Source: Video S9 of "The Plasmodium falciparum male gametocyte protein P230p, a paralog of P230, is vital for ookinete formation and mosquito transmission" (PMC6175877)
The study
The authors disrupt the gene for P230p, a protein of male gametocytes, in the human parasite Plasmodium falciparum and follow gametocytes, gametes and mosquito stages. For comparison they study the rodent parasite P. berghei, including a mutant lacking both P230p and its paralog P230.

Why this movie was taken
The text cites Videos S7-S12 for the P. berghei double mutant. The file has no label, so it is unsure whether this one shows that mutant or a control such as wild type. Tail blood from an infected mouse is diluted in activation medium, which triggers males to release motile, whip-like gametes (exflagellation). By the methods, such samples are examined live in a Bürker counting chamber about 12-20 min after activation. Single light-microscopy view, no fluorescent marker; most round cells are red blood cells. No clock or scale bar; frame interval not given.

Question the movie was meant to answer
After activation, do male gametes move, and do they interact with surrounding red blood cells or not?

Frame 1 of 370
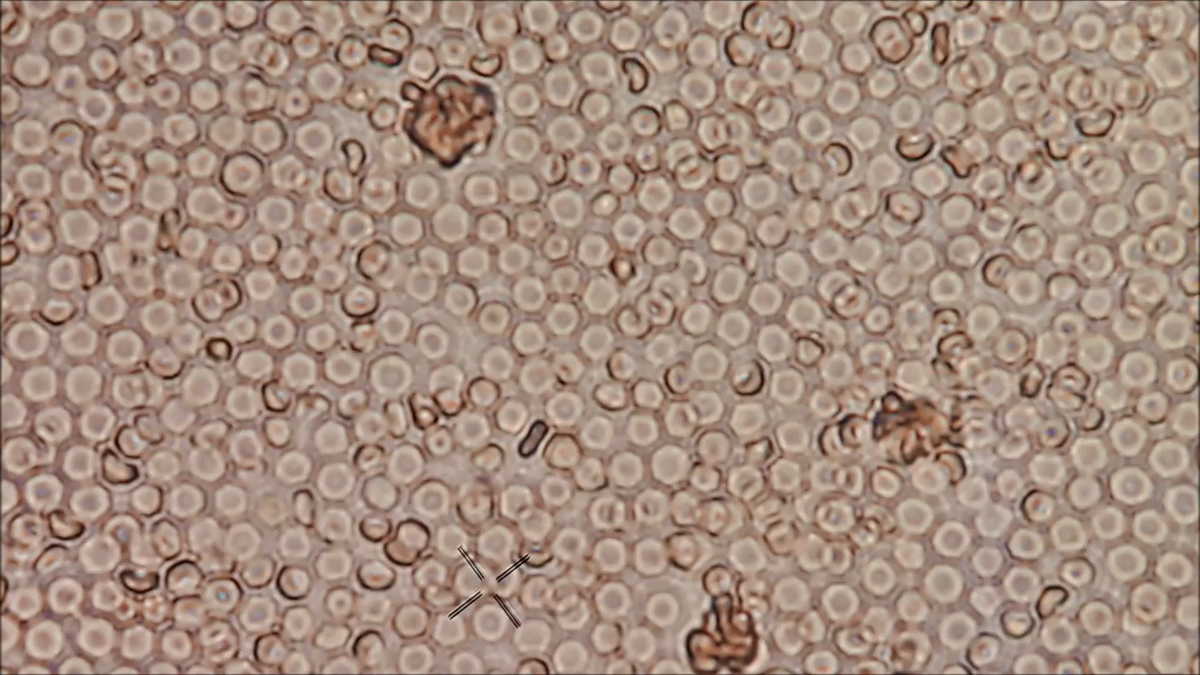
The system is mouse blood carrying *P. berghei*, caught shortly after the parasite's sexual stages have been switched on. In a mosquito, the drop in temperature and xanthurenic acid trigger male gametocytes; the activation medium stands in for that here. From other work, an activated male replicates its genome three times within about ten minutes, assembles axonemes in its cytoplasm, leaves its host red cell and sheds up to eight flagellum-like gametes [PMC10719364]. These gametes normally stick to neighbouring red cells and pull them into a cluster, the exflagellation centre. The surface 6-cysteine protein P230 is needed for this binding in P. falciparum, but P. berghei males lacking P230 alone still form centres about as often as wild type [PMC2851734]. So the test here is whether gametes beat, and whether they grip red cells.

Most red cells lie as a loose, evenly spaced single layer, some tipped on edge, with no general clumping. Against that background, three compact aggregates stand out, with red cells crumpled and packed together; they are probably exflagellation centres, although passive clumps remain possible. Individual gametes are too thin to make out, so beating and active pulling must be judged from later frames, and the genotype stays open.

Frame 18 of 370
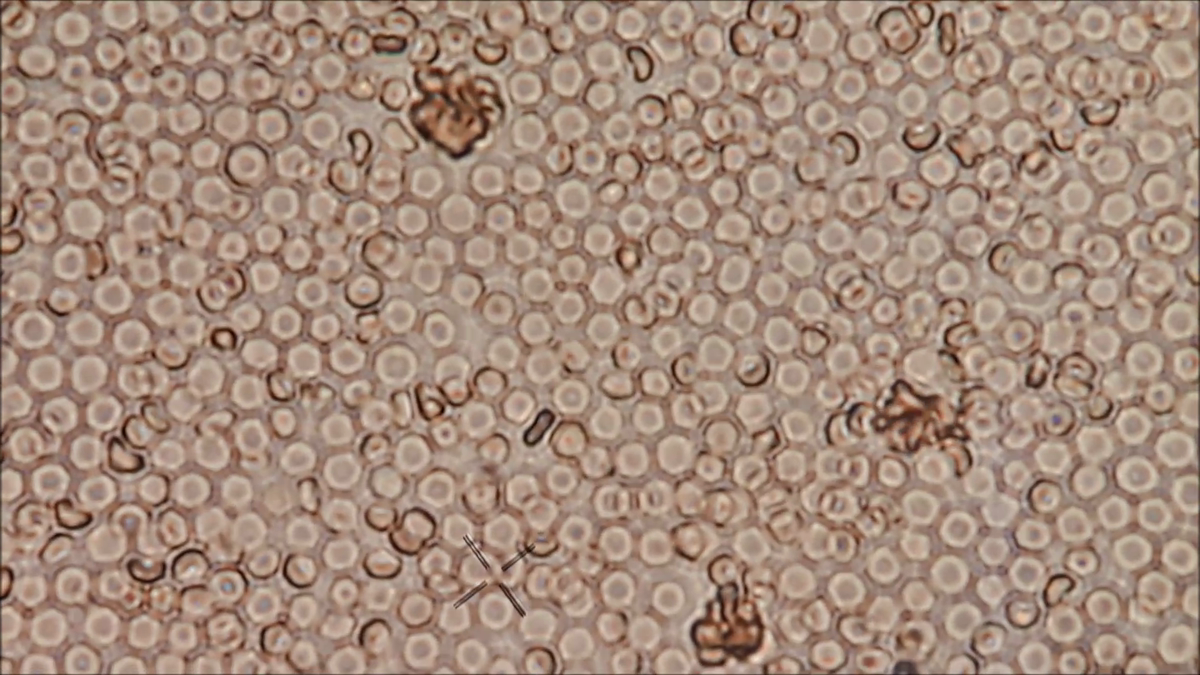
Motile male gametes are probably working inside all three aggregates, because the red cells packed there keep changing position and shape while the surrounding layer does not. In the upper aggregate the crumpled cells rearrange continually, going from a dense lump to a set of separate curved folds along its upper side. The right-hand aggregate opens from a blurred mass into a more radiating cluster. Neighbouring free red cells keep their arrangement and share only a slight drift of the whole field, so flow or Brownian motion would not easily explain this local churning. Beating axonemes, tugging on cells stuck to the gametes, would.

This strengthens the reading of these as exflagellation centres. The lower aggregate is the least active: its upright, finger-like cells keep their places, but the cells of its base shift and swell beneath them, by about half as much as in the upper aggregate. No new free cells are clearly recruited, and gametes remain unresolved, so attachment is inferred.

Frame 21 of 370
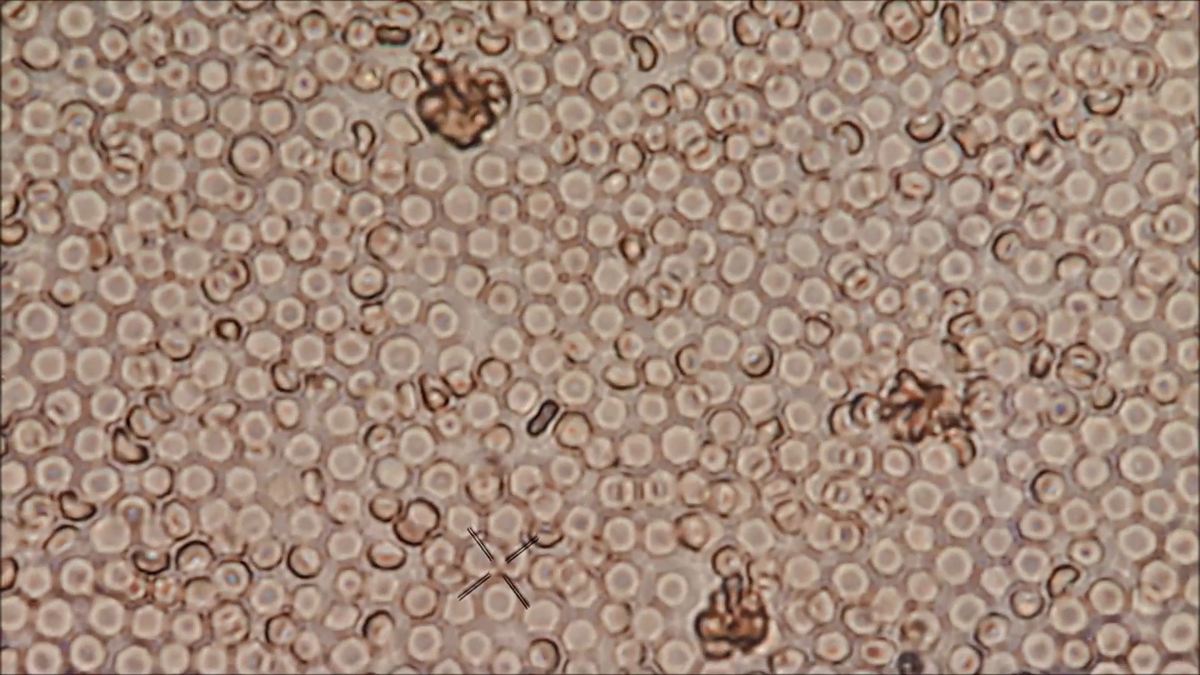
The packed red cells keep being reworked inside the aggregates, which fits continued axoneme beating by male gametes stuck to them. In the upper aggregate, the separate folds draw back into a rounder, tighter rosette. In the right-hand one, the radiating folds shift and partly merge, while the curved cells at its edge hold their places. These changes take only a few frames, whereas the surrounding red cells move together with the drift and keep the same neighbours. The force therefore appears local, and probably reaches only cells in or touching each cluster.

The lower aggregate also changes slightly, mainly in its base, while its upright finger-like cells stay close together, so it remains the least active of the three; a small tilt or focus change could add to this. No free red cell is pulled in and none escapes, so these look like already formed clusters being tugged about. The gametes themselves remain unresolved, so binding is still inferred.

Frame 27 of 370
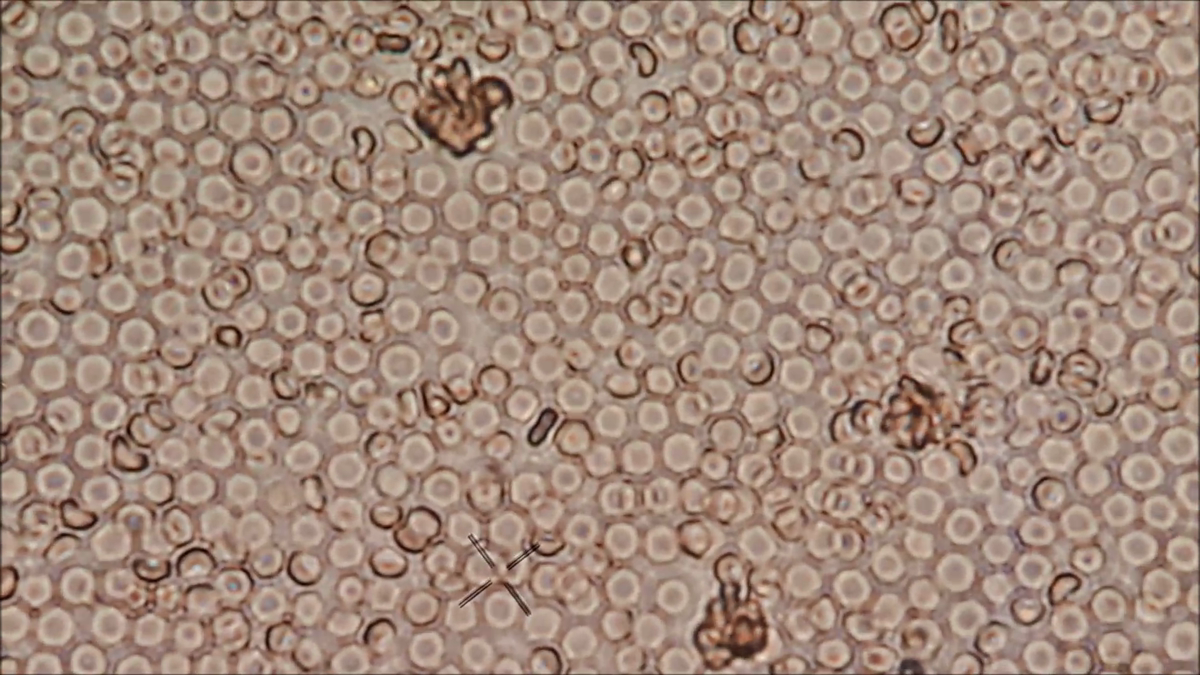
All three aggregates are being deformed from within, and the lower one is now clearly more active than before. Its upright red cells spread from a closed stack into separate, slender prongs while its base is reshaped. Neighbouring cells keep their focus and arrangement, making tilt or refocusing a poor explanation.

In the upper aggregate, the tight rosette reopens over several frames into upward-pointing folds, with one cell bulging at its side. Having opened, closed and opened again, it seems to hold its cells while the force on them shifts. That would fit beating gametes that tug on deformable, attached red cells, which then partly recoil; simple stirring should scatter loose cells. The right-hand aggregate meanwhile draws its spread folds into a more compact core, so the clusters are not moving in step, as expected of independent force sources.

The surrounding layer is still not visibly recruited, although the gap between the upper aggregate and a round red cell at its flank is closing. The gametes and their contacts remain unresolved.

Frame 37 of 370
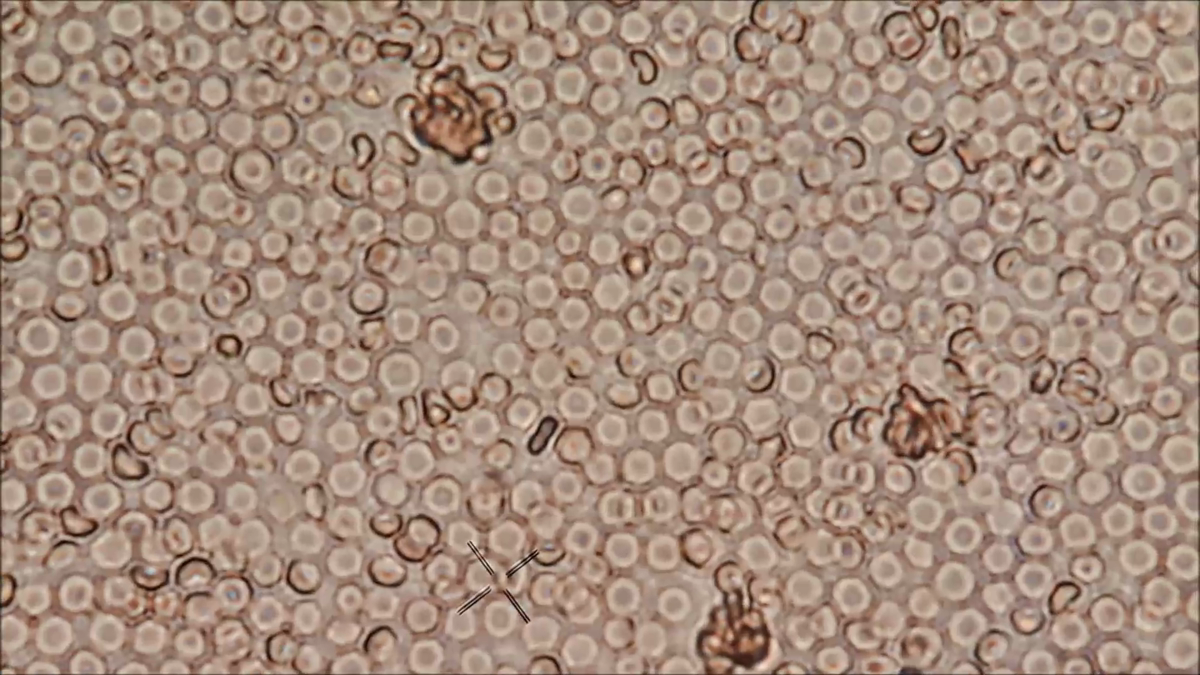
The upper aggregate is pulled back into a rounded rosette, the second time it has closed after opening, so the force inside it is still changing while its red cells hold together. Its upward folds and the dark cell bulging from its flank persist through the first half of the interval. The folds then draw in, and the bulging cell shifts down the side, where a smaller, paler ring remains at the rim. That cell was probably turned and tugged by a gamete while staying attached, though a change in its tilt alone could look similar.

On the opposite flank, a round red cell that had stood apart from this aggregate comes into contact at about frame 28. It shifts by a fraction of its diameter, and a fold of the aggregate then overlaps its near side. This is the first free cell seen to meet a cluster, though it is pressed rather than drawn in, and a grip cannot be told from a push. Two curved red cells just beyond it keep their place, which suggests that pulling requires contact and that fluid stirred by beating is too weak to move them.

The lower aggregate keeps its prongs and rearranges only modestly, and the right-hand one tightens slightly, so activity is uneven between clusters. The gametes remain unresolved.

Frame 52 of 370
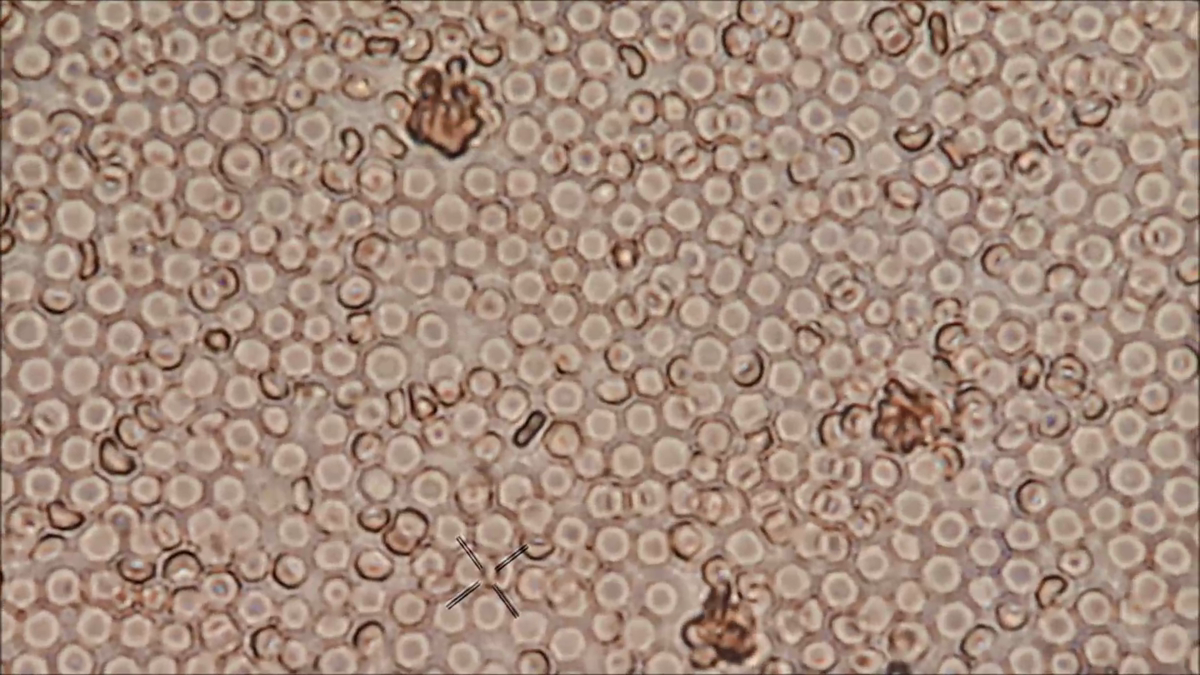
The red cells in all three clusters are still being pulled about without coming apart, so the force inside them persists and so does whatever holds them together. In the upper cluster, the rounded rosette opens for a third time, its cells separating into upright folds under a scalloped crown. The lower cluster does the reverse: its slender prongs last for most of the interval, then draw together into one dark, shorter projection over a lumpier base. Folded red cells in the right-hand cluster loosen slightly. Repeated reshaping, out of step between clusters, fits separate groups of beating gametes tugging on attached, elastic cells, though the gametes and contacts remain unresolved.

Away from the clusters, red cells keep their shapes and neighbours and only share the drift. No free gamete can be seen nudging through them, so detectable activity is confined to the clusters; gametes swimming without touching cells could still be missed. No cell clearly joins or leaves.

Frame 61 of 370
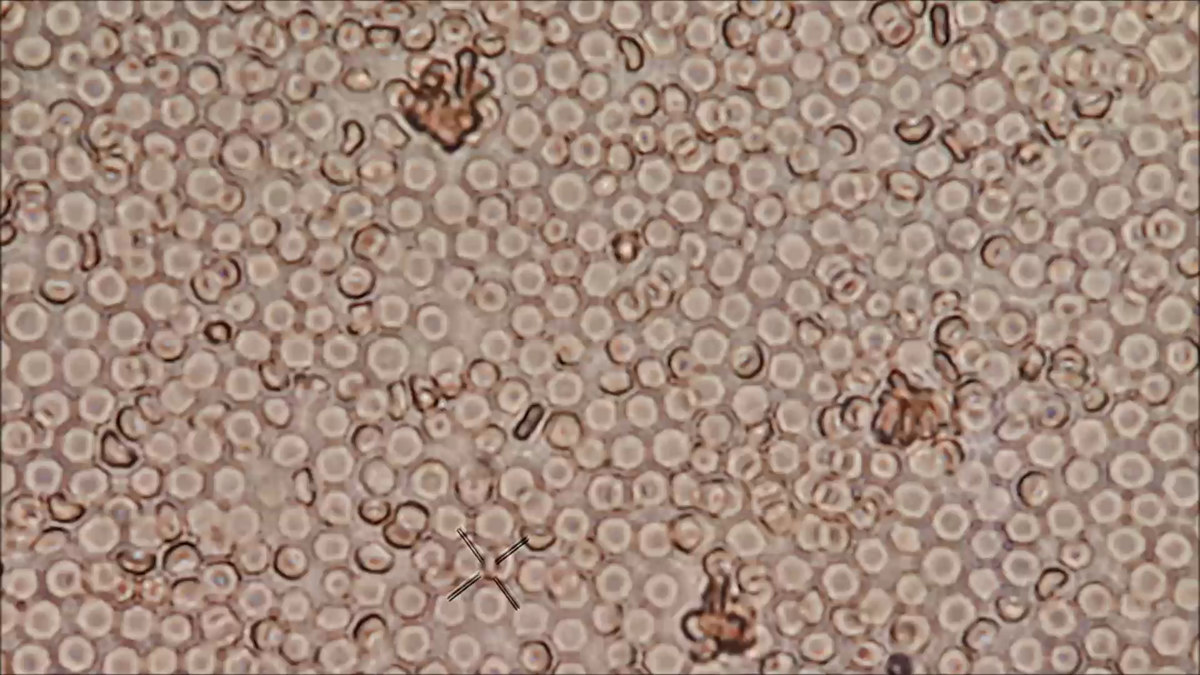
Beating gametes are probably now pulling the attached red cells outward, since two clusters extend slender projections while their bases hold together. In the upper cluster, the scalloped crown gives way over several frames to a tall, narrow loop standing above the other folds, and the body below tapers to a point. The loop is probably a red cell stretched or turned edge-on while its lower end stays held; the view cannot separate these. The lower cluster's short, dark projection lengthens again into slender parallel prongs, reversing its last closure, so it too cycles between open and closed as the upper one does. The right-hand cluster gathers its folds into a more compact, comb-like block.

The round red cell at the upper cluster's flank is pressed again: a fold pushes across its near side by the end of the interval, yet the cell stays in place and keeps its far outline. Free red cells away from the clusters show only the common drift, with shapes and neighbours kept. Force therefore still appears confined to the clusters and the cells touching them. I see no clear recruitment or escape, and the gametes themselves remain unresolved.

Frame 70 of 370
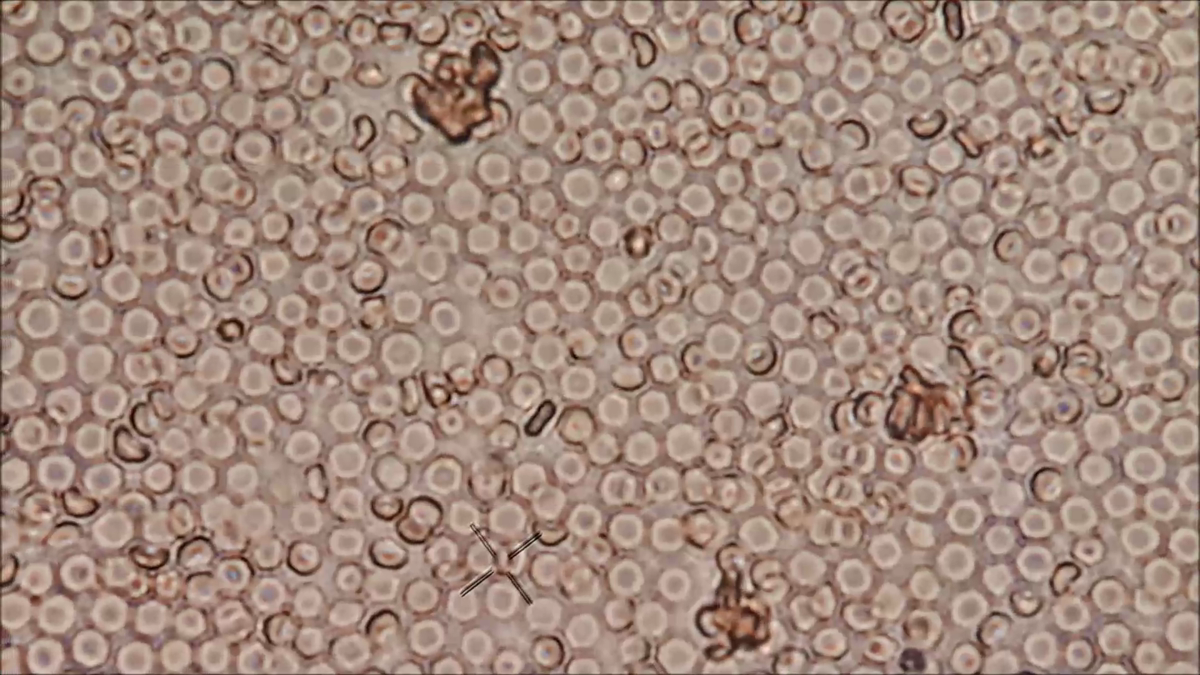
The upper cluster takes back the cell it had extended. Its tall, narrow loop shortens and thickens over the first half of the interval and ends as a broad, dark-rimmed lobe at the same corner, above a more compact, lobed body. A red cell stretched by a gamete and then released would recoil like this while staying attached, since its membrane is elastic. A cell simply rolling from edge-on towards face-on could look similar.

The lower cluster's parallel prongs draw together into one narrow, tapering projection, while a curved cell at its foot stays in place. The right-hand cluster keeps its comb-like block with only small shifts in the folds, so activity there is weaker over this interval.

Far from the clusters, free red cells keep their neighbours, tilt and shape, and share only the field's drift. This supports force acting through contact, with no recruitment or release visible, though the gametes remain unresolved.

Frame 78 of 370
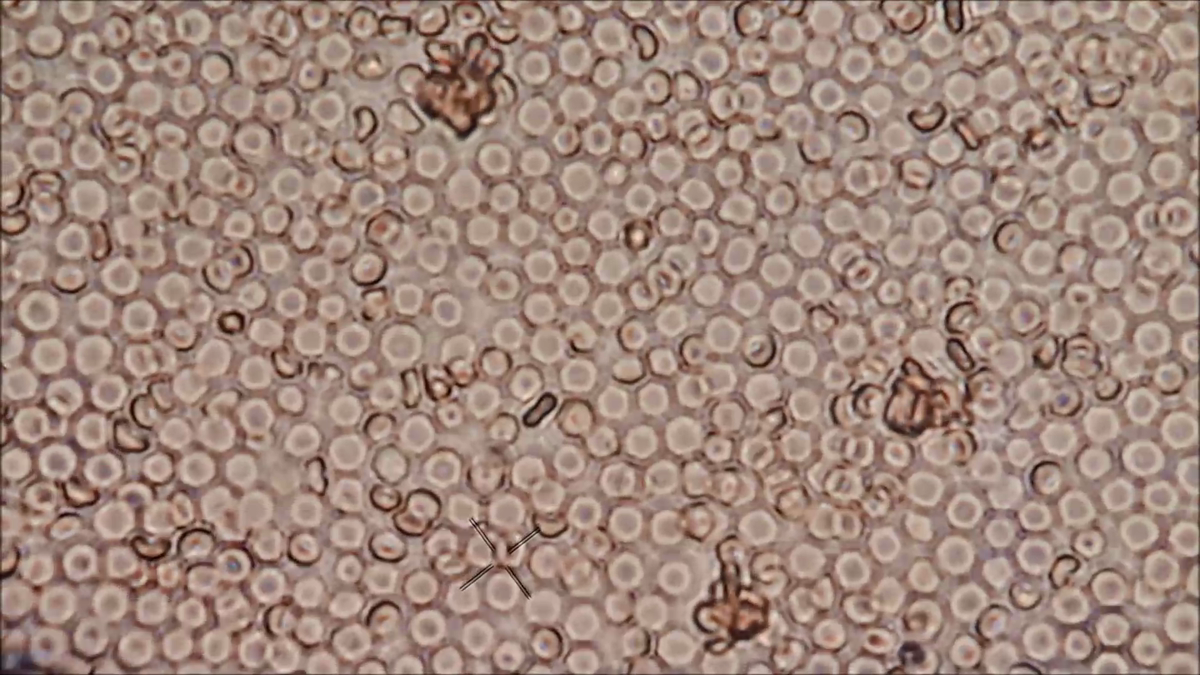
The upper cluster opens again, and the change comes mostly at the end of the interval. Its broad, dark-rimmed lobe lasts through most of the frames, then gives way to several separate loops fanning out above a dense, tapered base. Red cells held at one end and tugged at the other by beating gametes would spread like this. The base keeps its place, suggesting that the shared attachment lies there, though the gametes and contacts remain unresolved.

In the lower cluster the narrow projection straightens into upright, parallel prongs over a folded base, again reversing its last closure. The right-hand cluster's comb-like folds become a rounder mass. A curved red cell at its upper edge now shows as a short, dark-rimmed rod; it was probably turned by contact with the cluster, but passive tipping is possible, so I would not call it recruitment.

Away from the clusters, red cells keep their neighbours and shapes apart from the common drift, so no free-swimming gamete is visibly disturbing them.

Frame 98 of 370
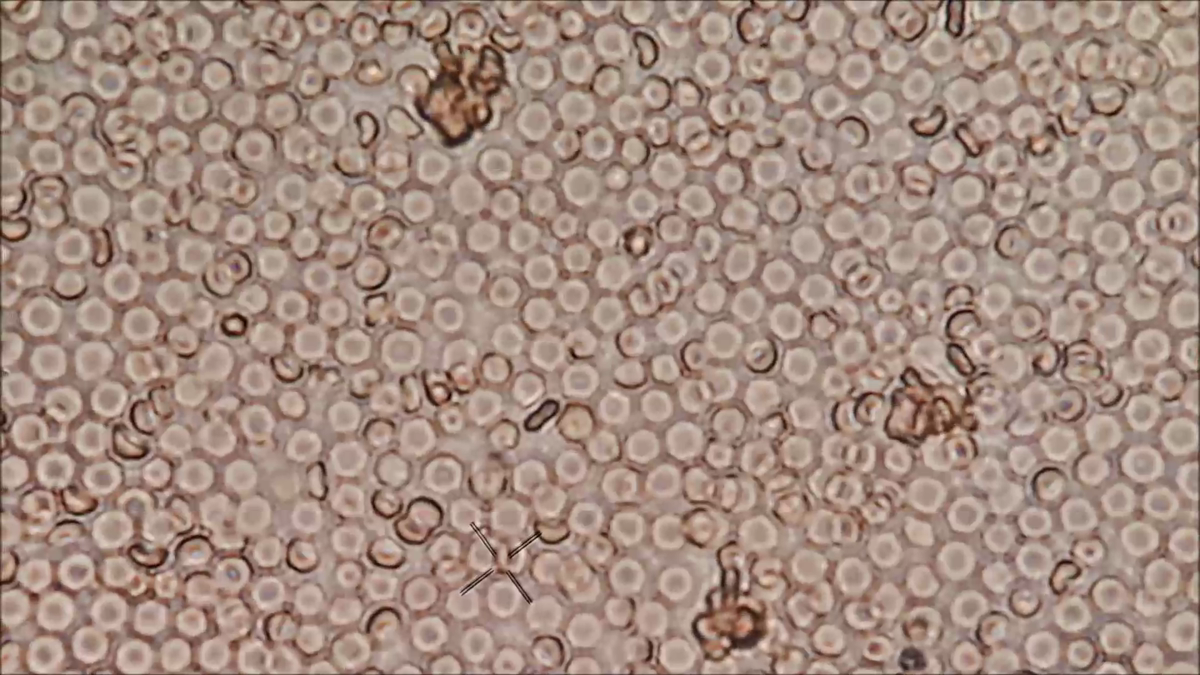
The upper cluster keeps cycling, and its openings can be brief. Within a few frames the fan of loops gathers into one dark lobe at its outer corner. This lobe lasts several frames before loosening again into upright, separate folds over a blunt, tapered base. The base stays together while its outer cells are repeatedly displaced, which fits red cells anchored at a shared site and tugged by beating gametes, with some elastic recoil.

The lower cluster holds its parallel prongs through the whole interval while its folded base becomes rounder, so force there may now be steadier or weaker. The right-hand cluster loosens from a rounder mass into distinct folds. The rod-like red cell at its edge stays put and is not drawn in, which weakens the idea that the cluster was actively turning it.

Free red cells far from the clusters share only small whole-field shifts and keep their neighbours. No recruitment, release or free gamete is visible, so binding remains inferred.

